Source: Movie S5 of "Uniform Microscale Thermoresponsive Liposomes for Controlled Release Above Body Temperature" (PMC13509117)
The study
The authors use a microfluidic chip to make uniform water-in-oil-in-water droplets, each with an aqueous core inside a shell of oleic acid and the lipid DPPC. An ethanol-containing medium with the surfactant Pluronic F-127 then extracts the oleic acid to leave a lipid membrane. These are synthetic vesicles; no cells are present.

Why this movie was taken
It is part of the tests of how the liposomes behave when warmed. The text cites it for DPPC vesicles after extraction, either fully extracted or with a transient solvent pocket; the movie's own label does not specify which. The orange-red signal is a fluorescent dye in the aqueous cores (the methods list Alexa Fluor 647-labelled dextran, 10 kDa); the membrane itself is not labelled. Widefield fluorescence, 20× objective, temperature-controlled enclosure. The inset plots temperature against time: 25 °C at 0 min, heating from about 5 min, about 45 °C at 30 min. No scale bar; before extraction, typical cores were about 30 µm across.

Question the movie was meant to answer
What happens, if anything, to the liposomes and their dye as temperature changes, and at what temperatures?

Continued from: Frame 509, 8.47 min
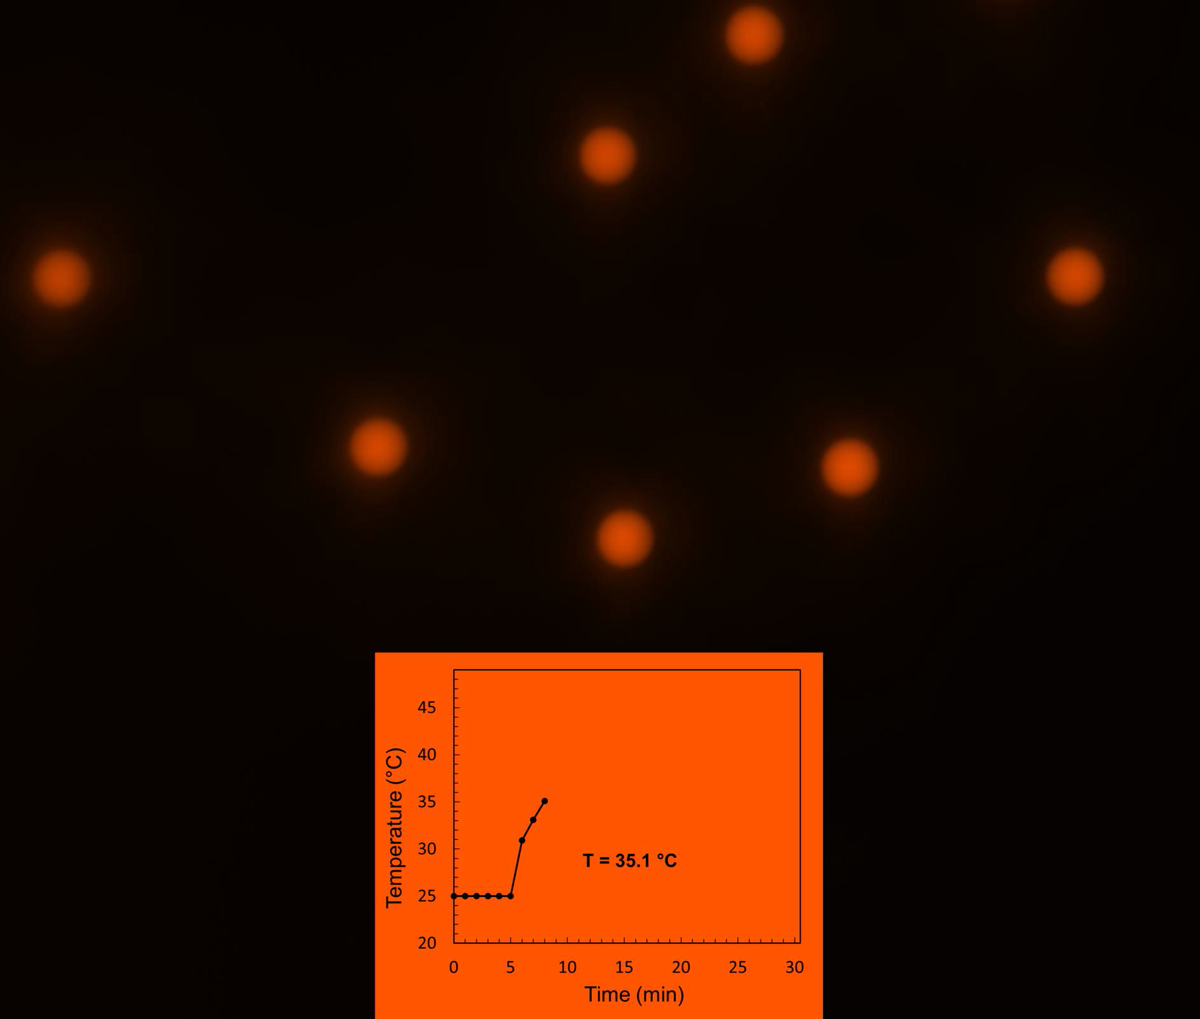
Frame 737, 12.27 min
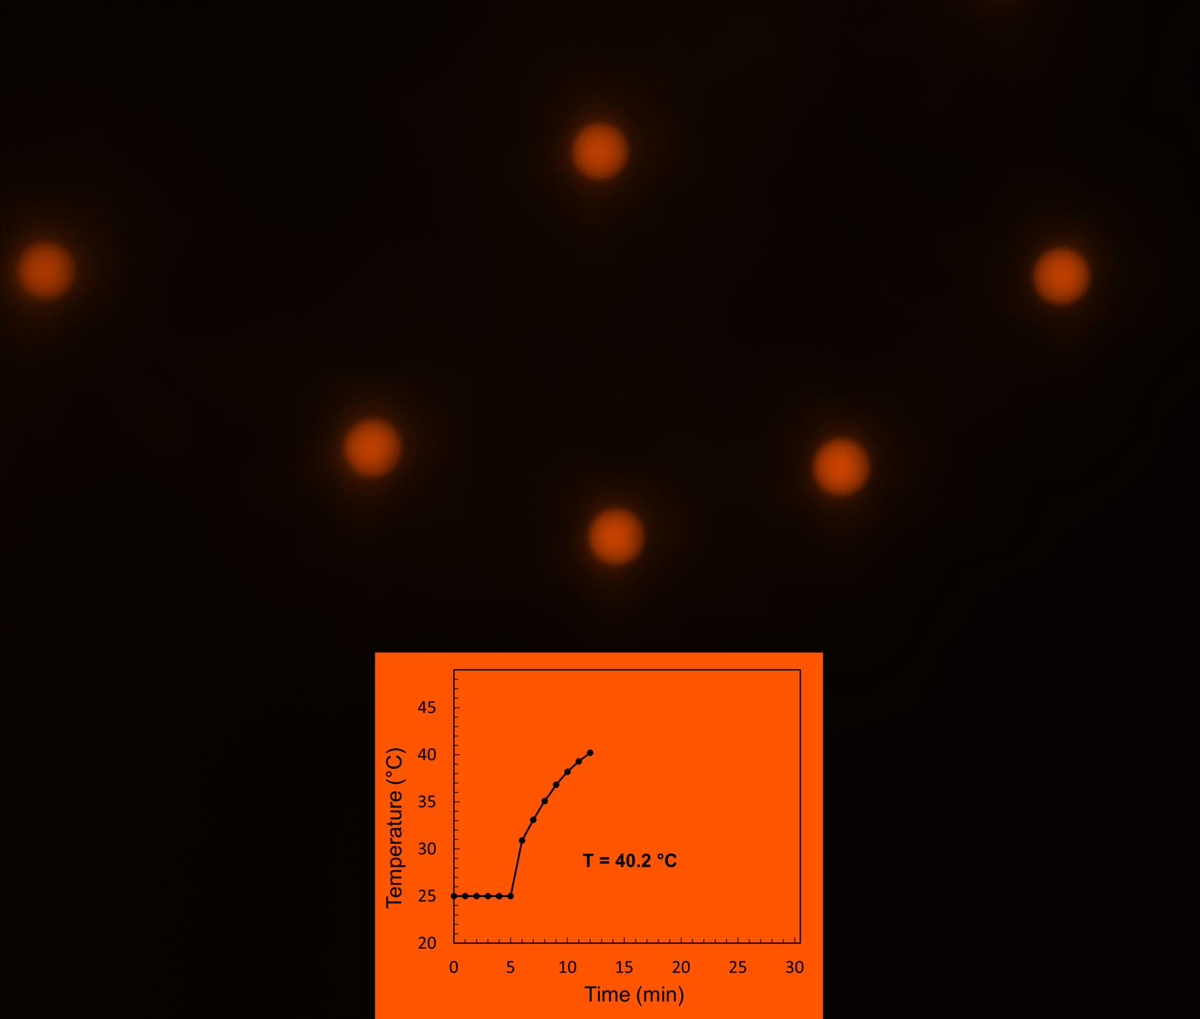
One vesicle, the uppermost, opens at 8.53 min, at a reading of 35.9 °C, and loses most of its dye within about 20 s. In the first four seconds dye spills from the side facing the vesicle farthest right, while the opposite edge stays sharp and advances by nearly a tenth of a diameter. Only a broad cloud then remains, which thins over the next minute or so. That is sudden release through a local opening rather than a slow leak or the vesicle drifting away.

The reading is well below pure DPPC's main melting at 41.4 °C and almost at its rippled-gel transition at 35.6 °C (PMC6214938), so packing defects formed there may have opened the membrane. Oleic acid lowers both transitions in the same work, so a membrane that kept some could already be melting, or a leftover solvent pocket could have weakened it. One event cannot separate these.

The other six keep their diameter and sharp outline up to 40.2 °C, so the failure is individual. They dim together to about 80% of their starting brightness, and the loss quickens from about 1% of the initial signal per minute at 25 °C to roughly 2.5-3% between 9 and 12 min. Faster bleaching or heat-dependent dye brightness could cause this, but a slow leak shared by warmed membranes would look the same.

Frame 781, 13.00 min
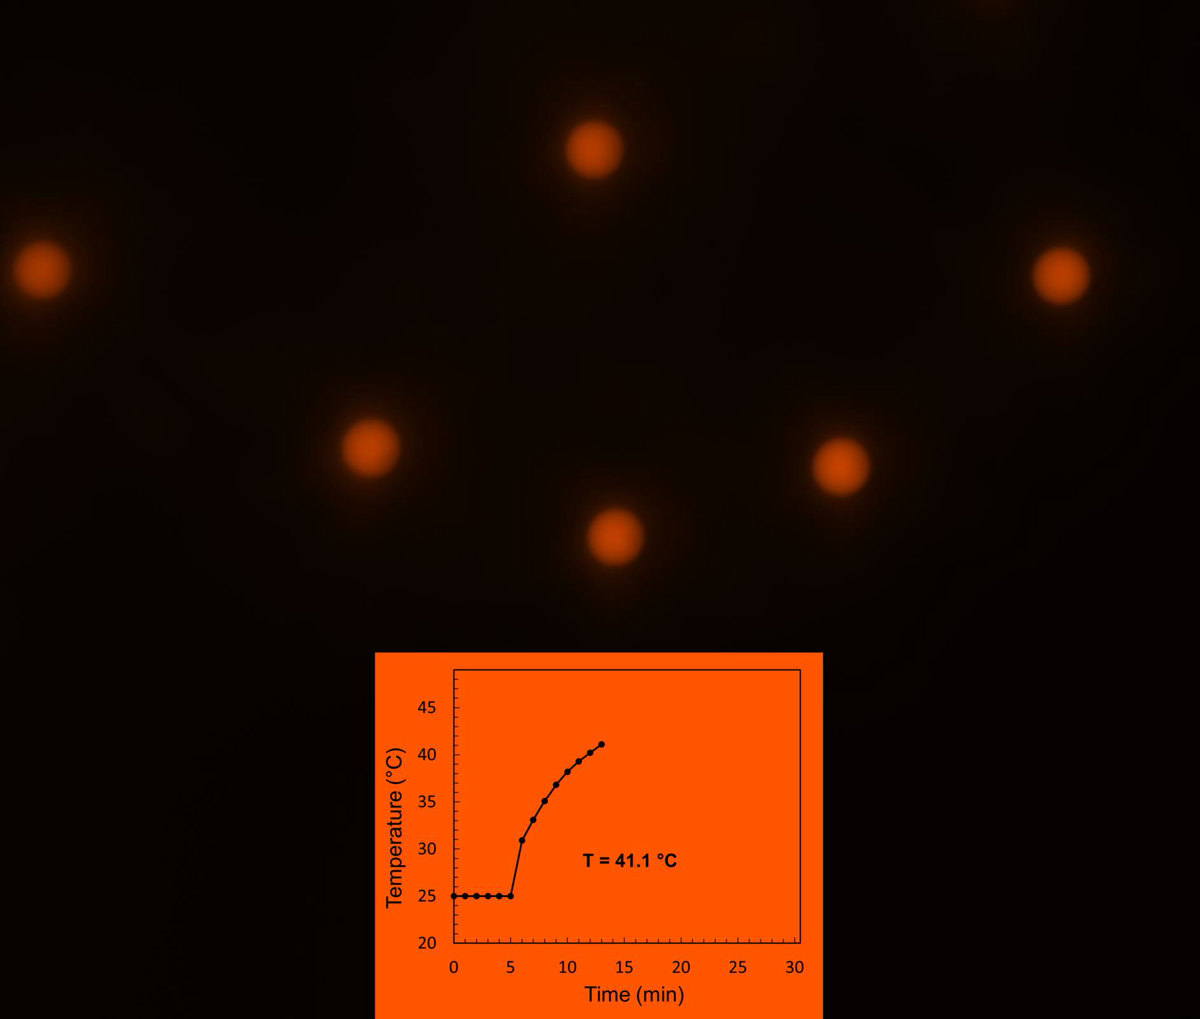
The six remaining vesicles still hold their dye as the reading rises from 40.2 to 41.1 °C, the temperature at which pure DPPC melts from gel to fluid. All six cores stay round, with unchanged diameter and no clear dimming, and no dye cloud appears, so the approach to the transition opens none of them wide. The 41.1 °C point arrives only with this frame, and the membranes may lag the sensor, so this does not yet test them in the fluid phase.

In other work, DPPC area grows by roughly a quarter on melting, which would leave slack membrane around a core of fixed volume. The still-round cores show no such slack; either melting is incomplete, or the extra area is held in folds or buds the lumen dye cannot show.

The upper-middle vesicle drifts about 10% of its diameter in the earlier direction, while the one farthest right now hardly moves, perhaps because it has settled or stuck, or because the flow differs locally.

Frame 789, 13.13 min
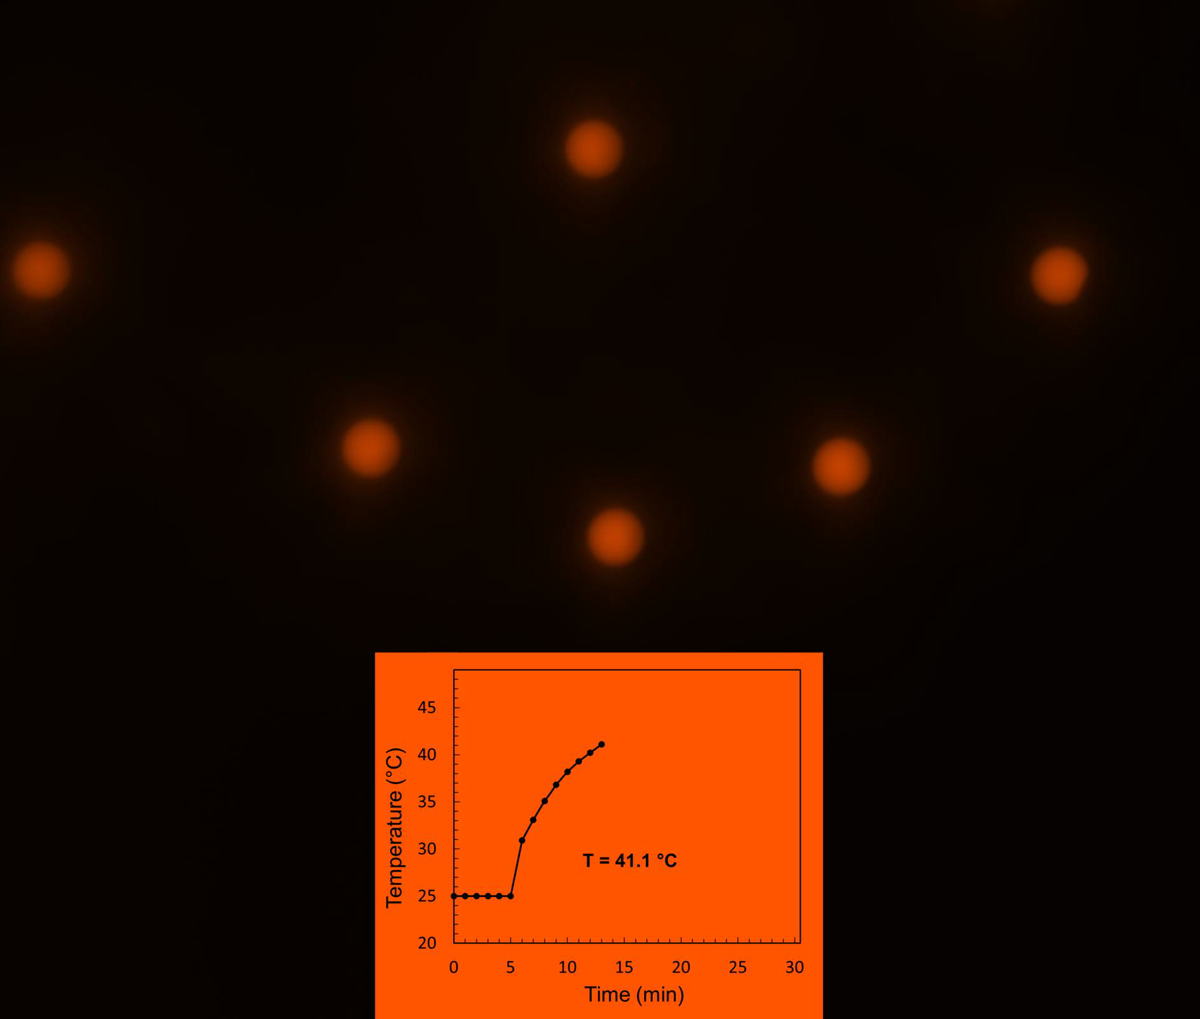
One vesicle, the one farthest right, now departs from a sphere, the first shape change in any core. Its outline is round at 13.05 min, but about four seconds later the lower edge facing away from the group is flattened or slightly dented, while the core keeps its dye and nearly its full diameter.

A sphere already has the least area for its volume, so a dent needs spare membrane or some lost volume. With the last reading at 41.1 °C, the start of melting could supply both the area and the softness, and this may be the slack missing from the earlier frames. Alternatively, a residual oleic acid pocket, dark in this channel, could be pressing into or shifting against the core, or the membrane could be starting to fail locally. No dye cloud is visible, so there is no evidence of rupture yet.

The other five stay round and sealed, so the response is again individual rather than collective.

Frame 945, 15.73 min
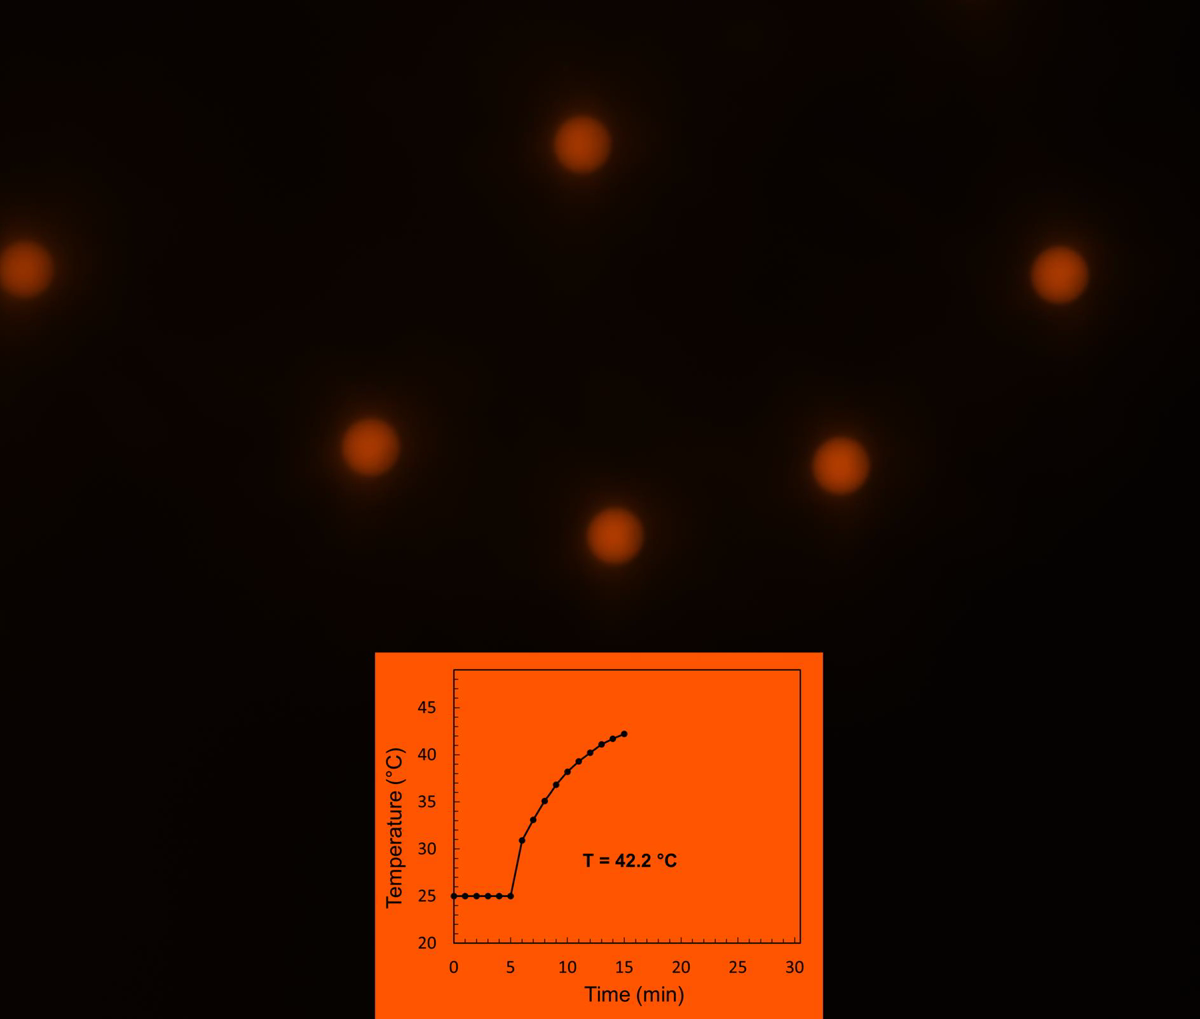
The six remaining vesicles stay sealed against any wide opening as the reading rises from 41.1 to 42.2 °C, just past the melting point of pure DPPC. All keep their diameter and a round outline, with no dye cloud. If the membranes track the sensor and are nearly pure, they have probably passed through gel-fluid coexistence, the range where leakage is expected to peak, without opening wide to the dextran. Their shared dimming is now about 4% of the remaining signal per minute, roughly four times the 25 °C rate. The temperature barely changes here, so a simple heat-dependent loss of dye brightness explains it poorly; faster bleaching, or a slow leak common to all six, fits better.

The vesicle farthest right is round again within about 20 s of denting, with no obvious loss of diameter or dye. Its dent was therefore brief and reversible, which weakens the earlier ideas of lasting slack from melting or progressive failure. A solvent pocket shifting or detaching, or something dark passing in front, fits better, but neither is visible.

The leftmost vesicle drifts outward by nearly a third of its diameter and the upper-middle one follows by about a fifth. The other four barely move, so local flow and surface attachment remain likely.

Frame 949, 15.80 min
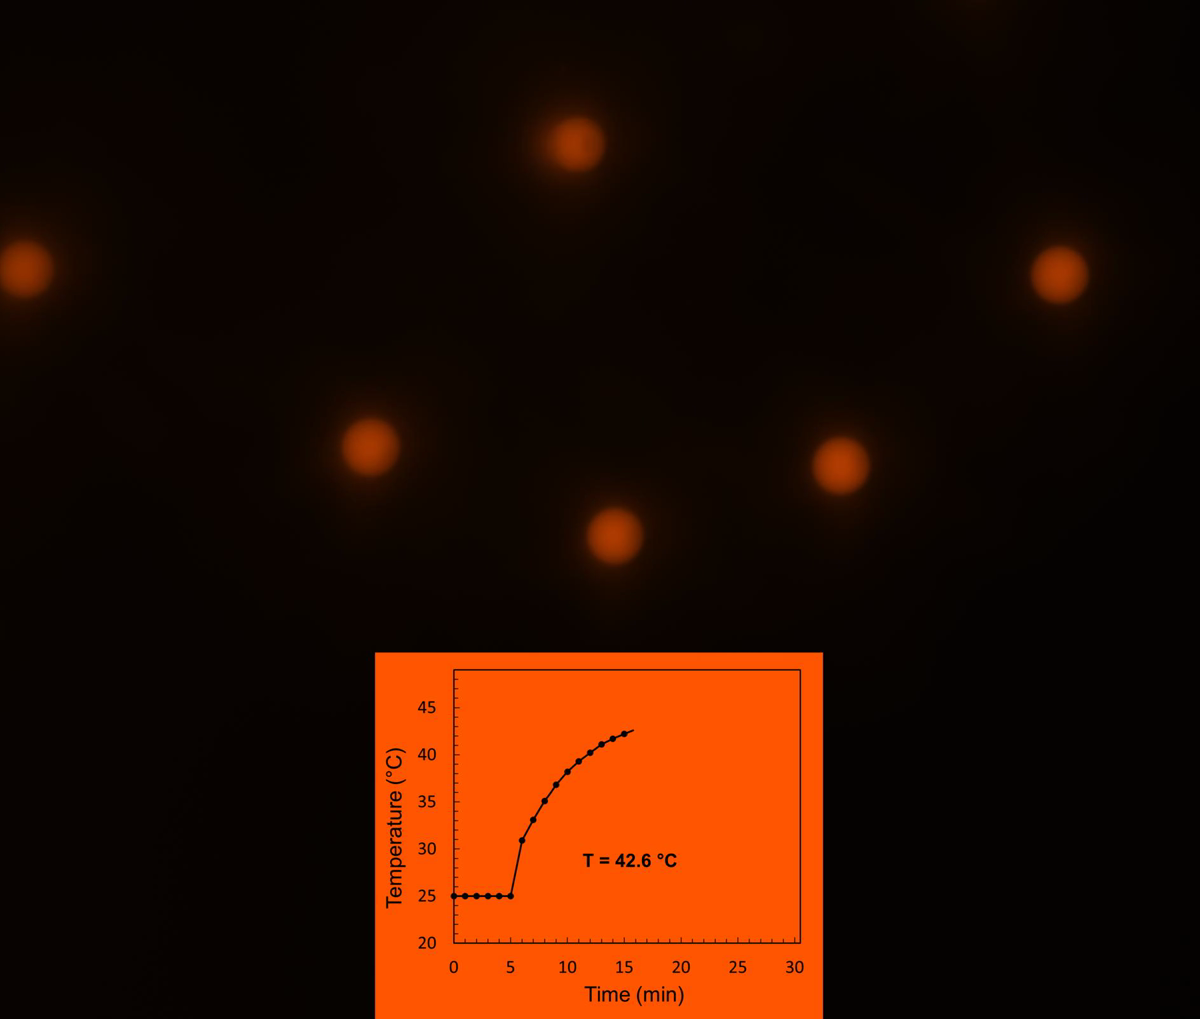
The upper-middle vesicle is losing its seal, and the dye is escaping through one side. Within about four seconds, at a reading of 42.6 °C, its edge facing the leftmost vesicle blurs into a diffuse cloud while the opposite edge stays sharp, which points to a local opening rather than leakage over the whole membrane. The core also dims and narrows slightly. The other five do not change, so bleaching or heat cannot explain it.

The far edge advances toward the leaking side by about a tenth of the diameter, faster than the earlier drift. Membrane tension, or residual solvent pulling the film open, may be squeezing the core out through the hole, since diffusion alone would not shift that edge. A dimmer cap has also appeared just inside that far edge; dye-free lipid or solvent taking up part of the core there is one possible cause.

This failure comes just above pure DPPC's melting point and opens away from the side on which the uppermost vesicle opened at 35.9 °C. Melting may have weakened this membrane, but its five neighbours remain sealed at the same temperature, so differences in residual solvent or local defects probably matter too.

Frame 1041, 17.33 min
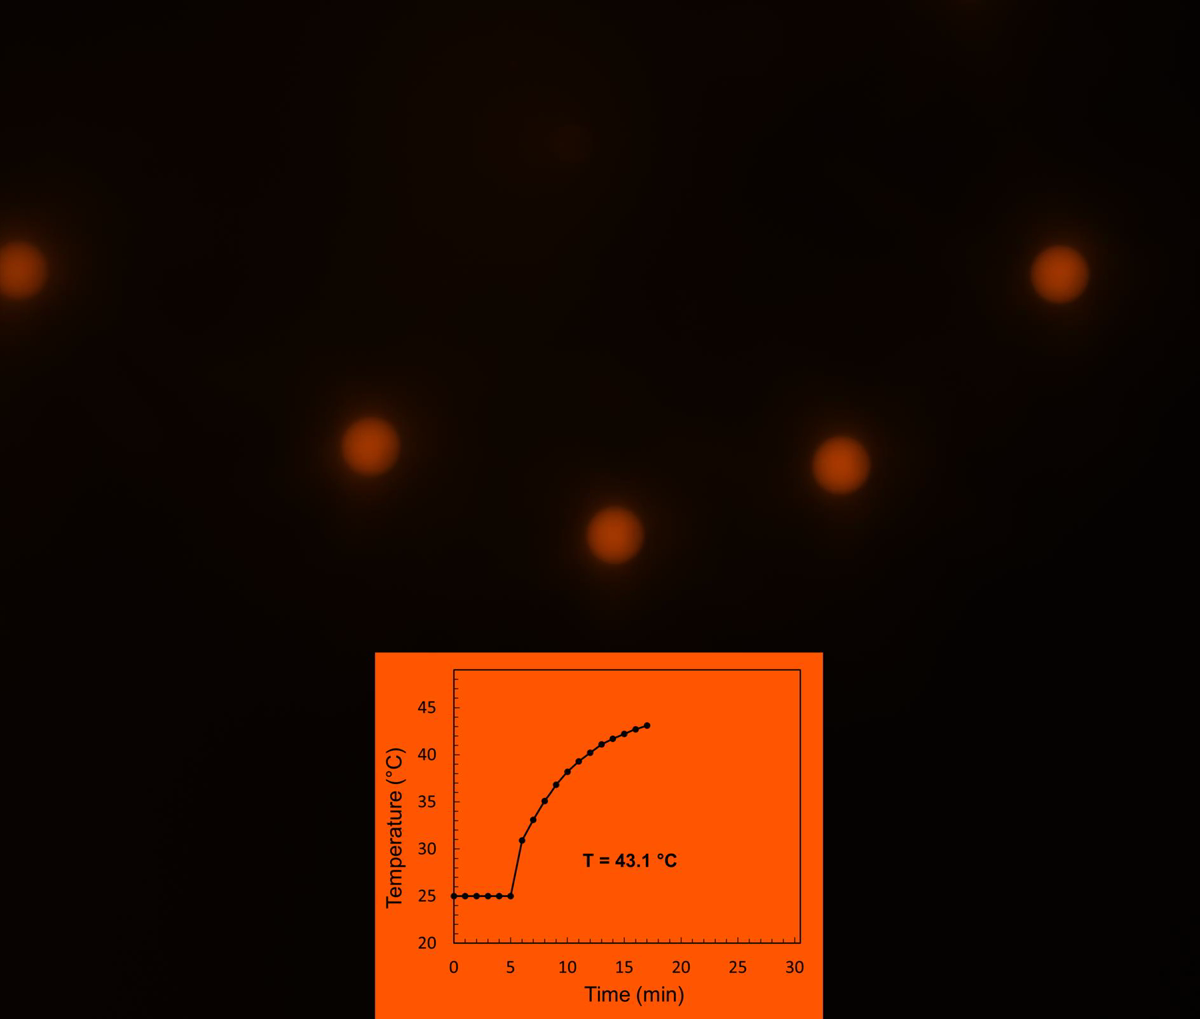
The upper-middle vesicle empties in two phases: most of its dye escapes within about 15-20 s, and the rest leaves over roughly the next minute, as the reading rises from 42.6 to 43.1 °C. The early cloud stays centred toward the leaking side, which supports release through one local hole. Over the first 20-30 s the core contracts to about three quarters of its diameter, then stays round with a clear outline, a dimmer cap on its far side, while its excess signal halves about every 25 s. Its neighbours hold, so bleaching cannot explain the loss.

The persisting outline shows that the membrane did not disintegrate at once. Probably it expelled part of its contents, contracted and narrowed the hole, leaving the remaining dextran to diffuse out. Yet pores opened by electric pulses in fluid phosphatidylcholine vesicles usually close within about 50 ms (PMC9710609), and a bilayer can hardly stretch or shrink. A hole that leaks for a minute in an outline that gives up over 40% of its area suggests that lipid is being drawn into a thick rim or a solvent pocket, rather than a clean bilayer resealing.

The other five stay round and sealed about 2 °C above pure DPPC's melting point, so melting alone does not force release.

